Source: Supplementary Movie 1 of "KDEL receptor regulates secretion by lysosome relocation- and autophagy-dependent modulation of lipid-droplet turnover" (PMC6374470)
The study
The authors work in cultured human cells and ask how membrane traffic from the endoplasmic reticulum to the Golgi relates to lysosomes, autophagy, lipid droplets and secretion. One protein they follow is p62/SQSTM1, a cargo receptor of selective autophagy.

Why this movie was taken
It is the wild-type p62 case in a set of five live movies; the others use p62 or dynein light chain (DynLRB1) mutants. H4 cells transiently express wild-type p62/SQSTM1 fused to mCherry (taken to be the magenta channel), and lipid droplets are stained with BODIPY 493/503 (taken to be green). The colour key is not printed. Because transfection is transient, cells without magenta may be present. Single two-colour panel, Leica SP8 confocal, 37 °C, in medium without phenol red; no starvation or drug is mentioned. 31 frames; the printed clock runs from 00:00 to 02:30, without units, most likely min:s (about 5 s per frame). No scale bar is given.

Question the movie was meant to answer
How are p62 puncta and lipid droplets placed relative to each other, and how does each move over time?

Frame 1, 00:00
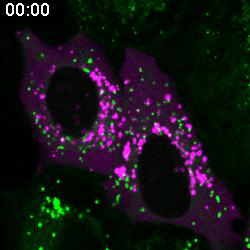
Two neighbouring H4 cells express p62-mCherry, surrounded by cells that have lipid droplets but little or no p62 signal. p62 is a selective-autophagy receptor: its PB1 domain builds oligomers, its UBA domain binds ubiquitinated cargo, and its LIR motif binds LC3 on forming autophagosomes. Lipid droplets bud from the ER as neutral-lipid cores under a phospholipid monolayer. In other work, dynein and kinesins carry droplets along microtubules, and autophagy can deliver them to lysosomes. The movie asks whether p62 bodies and droplets sit together and travel together.

At the start, p62 is split between a dilute cytosolic pool filling both cells and many dense puncta, some merged into larger clusters, crowded around the nuclei. The nuclei largely exclude it, apart from a few faint spots. Puncta could be p62 condensates, autophagosomes or lysosomes holding acid-resistant mCherry; overexpression probably enlarges this population. BODIPY-stained droplets are small and interspersed among the puncta, many adjacent and some overlapping, with others alone toward the periphery. At this resolution, overlap cannot prove attachment. One non-expressing neighbour holds a tight cluster of brighter droplets, another mostly faint dots, so droplet load varies between cells and cannot be attributed to p62. Only later frames can show movement.

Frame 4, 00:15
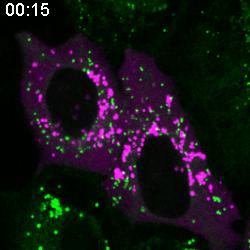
Small p62 bodies are mobile within seconds, while the large assemblies barely shift. Around both nuclei the small puncta rearrange at every time point, too crowded to track individually, whereas the big clusters beside the lower cell's nucleus hold their places and change only in outline. Larger bodies probably meet more drag in the crowded cytoplasm, or are held by several tethers or opposing motors. On the outer side of that nucleus, separate puncta draw into a bridge toward the cell edge by 00:05 and it is still there at 00:15. This could be alignment along microtubules or clustering; fusion is not resolved.

Some droplets keep company with p62: one stays at the margin of a large cluster throughout, and droplets remain beside a lone punctum near the outer edge while their arrangement changes. That favours more than chance overlap there, but neither pair travels far enough to show co-transport. Other droplets, including one in the upper cell's tip, stay put without an evident p62 partner. The faint nuclear spots also barely move.

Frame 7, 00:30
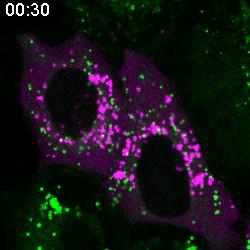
The p62 assemblies turn out to be loosely held. In the lower cell, the bridge on the outer side of the nucleus has begun to break up by 00:20 and is a group of separate puncta by 00:30, so it was a temporary gathering rather than a fusion. An elongated cluster on the nucleus's other side also loosens into smaller bodies. Only the bulkiest clusters hold position. Members that separate within seconds are more likely distinct condensates or vesicles sharing tracks or weak contacts than one coalesced body; movement out of the optical section may contribute.

The lone p62 punctum near the outer edge becomes more compact and keeps a droplet at its margin throughout, although which droplet is uncertain. This strengthens the case for local association, but the punctum hardly travels, so shared transport remains unshown. Farther out in the same cell, droplets without an evident p62 partner spread from tight groups into a short column, so droplets can also rearrange without visible p62 puncta.

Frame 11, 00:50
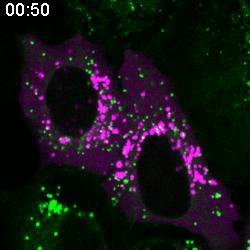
The p62 bodies keep exchanging neighbours, and the pair that had best supported p62-droplet association comes apart. Near the lower cell's outer edge, the main p62 punctum moves inward toward the perinuclear crowd step by step from 00:35 to 00:50, covering about a tenth of the nucleus's length. A droplet stays where it was, with only a small, faint p62 spot nearby from 00:35, perhaps a piece left behind. The contact therefore lasted at most a few tens of seconds, or was mere proximity, and no droplet is clearly carried along. Inward motion would fit dynein-driven transport, but one such run cannot identify the motor.

Clustering is also reversible. The p62 cap over the lower nucleus splits by 00:40 and closes into an arc by 00:50, with droplet signal within it; puncta on the nucleus's outer side regroup too. In the upper cell, a row of p62 bodies below the nucleus compacts into one cluster. Meanwhile, the peripheral droplet column gathers into two groups without visible p62 puncta, so p62 clustering is not needed for that rearrangement.

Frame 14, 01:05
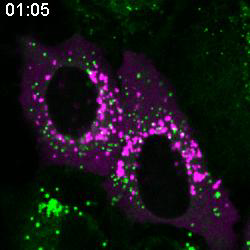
P62 bodies break apart and join in different places at once, which again suggests gatherings of separate bodies more than set masses. In the upper cell, the bulky cluster beside the nucleus draws into a string along the nuclear edge by 01:00, then separates into smaller bodies, so even bulky clusters do not hold for long. The lower cell does the reverse, as a round body and its neighbour come together by 01:00 into one elongated cluster, though contact or fusion cannot be told apart. Pulling by motors along microtubules could explain the stretching. Near the same cell's outer edge, what is probably the p62 punctum that left its droplet continues inward and reaches the outer shoulder of the nuclear cap by 01:05, with no droplet clearly following.

Some p62-droplet contacts last longer than others. On the outer shoulder of the lower nucleus, one overlapping pair and one side-by-side pair appear to persist throughout, yet barely travel, so a shared anchor or weak tethering is as likely as co-transport. Farther out, the droplet column briefly re-forms and separates again, while a nearby p62 body turns and shifts slightly outward without visibly carrying droplets.

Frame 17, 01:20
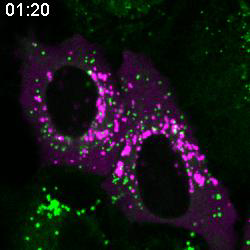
P62 bodies that join can come apart again, which favours contact over fusion. Beside the lower nucleus, the elongated cluster from the previous interval shows a round body nearly detached at 01:10, then close against its partner again by 01:15, so full coalescence now looks less likely there. The cap's outer shoulder packs tightly at 01:10 and loosens by 01:20. In both cells, p62 bodies also line up along the nuclear edge, perhaps on shared microtubules.

Droplets do not simply follow p62. Near the lower cell's outer edge, the p62 body turns and draws slightly inward while the droplet beside it stays behind. In that cell's upper lobe, what is probably one p62 punctum shifts toward the periphery past nearly stationary droplets. The shoulder contacts appear to last but still hardly travel, consistent with local tethering. In the non-expressing neighbour, a short row of droplets already extends from the main cluster at 01:05 and only changes its spacing, while droplets at the cluster's edge loosen and reattach. This happens without detectable p62-mCherry, so it does not need the expressed protein; endogenous p62 is invisible here.

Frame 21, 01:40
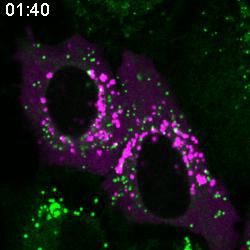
The p62 bodies now assemble the longest string so far. On the side of the lower nucleus facing the other cell, clusters that were separate at 01:20 stretch toward one another, connect with the perinuclear cap by 01:30, part slightly at 01:35 and form a nearly continuous chain by 01:40. The lower end hardly moves, so the gaps close mainly by elongation and filling in, which suggests bodies gathering along a shared track, probably microtubules, rather than a whole cluster travelling. In the upper cell, the p62 group above the nuclear shoulder instead separates into rounded bodies.

Droplets just beyond the string's lower end spread from tight groups into separate dots and do not join it, so p62 alignment does not draw in every neighbour. The shoulder overlap beside the lower nucleus persists nearly in place. Below the upper nucleus, an overlapping p62-droplet signal may shift toward the lower cell from 01:30 to 01:40, a tentative candidate for co-transport, but the step is short and the pair's identity uncertain.

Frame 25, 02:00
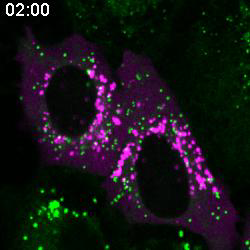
The long p62 string proves as temporary as the earlier bridge. By 01:45 it has pulled away from the perinuclear cap and split within its length. By 01:55 its lower pieces link up again, while a gap to the cap remains at 02:00. Bodies that part and rejoin along one line probably share a track, such as a microtubule bundle. Between the nuclei, two p62 bodies instead draw into one compact body by 01:45 that is still together at 02:00, so some contacts last longer; fusion is possible but unresolved.

My earlier reading that neighbouring droplets stay apart from the string needs softening: droplet signal now sits at its lower tip from 01:45. Beyond it, other droplets fall into a straight row toward the cell edge without matching p62 puncta, suggesting they use tracks too. Near the lower cell's outer edge, a p62 body appears to move outward and meet a droplet by 02:00. The co-transport candidate below the upper nucleus makes no clear further advance, so it gains no support.

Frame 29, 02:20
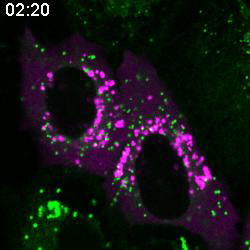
The p62 bodies keep parting and rejoining along the same lines, which again favours shared tracks over permanent merging. The string beside the lower nucleus narrows at 02:10 to a thin neck above a rounded lower body, without clearly breaking, then evens out into a thinner, straighter line by 02:20. Between the nuclei, the compact body is drawn into a short chain toward the lower cell's cap at 02:10, then compacts again by 02:15. It may deform, or lose and regain members, so lasting fusion is not supported. The cap loosens into rounded bodies while p62 on its outer shoulder packs together.

The p62-droplet meeting near the lower cell's outer edge is over within one sampling step: the p62 body is back at the perinuclear cluster by 02:05, and the droplets stay behind. In the upper lobe, what is probably one p62 punctum steps outward after 02:10 without carrying a droplet. The non-expressing neighbour's droplet cluster opens into a curved chain, again without p62-mCherry.

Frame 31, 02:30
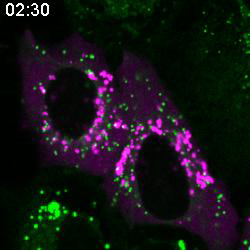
The p62 bodies end the movie still exchanging partners, with no net drift toward one site. Between the nuclei, the compact body opens into a short row by 02:25 and a small member stands apart by 02:30, so contact without lasting fusion fits best. The bar along the upper nucleus breaks into beads, while loose puncta in the lower cell's cap gather into elongated groups. The string beside the lower nucleus holds together, with droplet signal at its lower end.

In the upper lobe, the lone p62 punctum is gone from its place by 02:25; fainter signal near the peripheral droplets could be the same body, but defocus is possible. The non-expressing neighbour's droplet chain closes up again in part, leaving a curved tail, so droplet clustering is at least partly reversible without p62-mCherry.

Overall, p62 bodies and droplets share the perinuclear cytoplasm and meet repeatedly, but none clearly travels far with the other. Shared microtubules and motors remain an inference. The p62 and dynein light chain mutant movies can test whether those phosphorylation sites affect association, but they show neither microtubules nor motor activity directly.

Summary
P62 is an autophagy receptor that oligomerizes and binds ubiquitinated cargo and LC3. In the two expressing H4 cells, p62-mCherry is divided between diffuse cytosol and bright bodies crowded near the nuclei, while BODIPY-stained droplets lie among these bodies and farther out. This layout lasts the whole movie, but its members rearrange every few seconds. The lower cell's outer bridge forms by 00:05 and breaks up by 00:30. Beside the same nucleus, separate clusters make a long string by 01:40, split from 01:45, rejoin by 01:55, and form a thinner line by 02:20 that is still present at 02:30. Between the nuclei, a body compacted by 01:45 is a row again by 02:25. p62 therefore gathers reversibly, probably along microtubules, with no proven fusion. Droplets regroup too, including in a neighbour without detectable p62-mCherry. The outer margin of the lower cell's upper lobe also draws in slowly, by roughly a tenth of the nucleus's length, so small inward shifts there need not be organelle transport. The frames show no net collection of p62 at one site and cannot show cargo degradation.

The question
The movie answers this partly. Placement is clear at the scale of the cell: p62 bodies and droplets intermix near the nuclei, often touching or overlapping, while many peripheral droplets have no visible p62 partner (00:00, 01:20, 02:30). Whether contacts exceed chance is not settled: droplets with a clearly separate signal lie no closer to dense p62 bodies than crowding predicts, and overlapping signals cannot be separated from colour blending in this small, compressed movie. Both move in short, local, reversible steps. Some contacts persist with little travel, as on the lower nucleus's outer shoulder (00:50–01:40). Others break: from 00:35 to 00:50 p62 leaves a droplet behind, and another body meets droplets by 02:00 and is back by 02:05. I saw no convincing long-range co-transport, and steps of clearly separate side-by-side pairs were almost uncorrelated (r about 0.1, 63 steps); overlapping pairs could not be tested. Crowding, 5 s sampling and a single optical section prevent reliable tracking or proof of attachment. The mutant movies alter phosphorylation sites in p62 or a dynein light chain, so they can test association; naming the motor would need microtubule or motor inhibition.

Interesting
First, bright p62 bodies occupy only part of the perinuclear cytoplasm. The lower cell's pole away from its neighbour stays almost free of them, although it contains diffuse p62 and droplets. They may be retained near the centrosome or Golgi. The pattern is clear, the cause a guess; label both organelles and depolymerize microtubules.

Second, touching p62 bodies repeatedly separate. They may be gel-like condensates or membrane-bound vesicles rather than freely fusing liquid. Other work describes both slow-recovering p62 gels (PMC7782522) and liquid-like p62 droplets that fuse (PMC5939046). I am fairly sure of the separations, less of the material state. Photobleaching, LC3 and LAMP1 markers, and faster volumetric imaging would help.

Third, faint p62 spots lie within the nuclear outlines and barely move. p62 is known to shuttle into nuclei and can associate with PML bodies (PMC5391493), so these may be nuclear bodies. However, a faint BODIPY spot also lies inside the upper nuclear outline from about 00:30, which makes cytoplasm above or below the nucleus a serious alternative. Confidence is low. Z-stacks, PML staining and a nuclear-export block would test this.

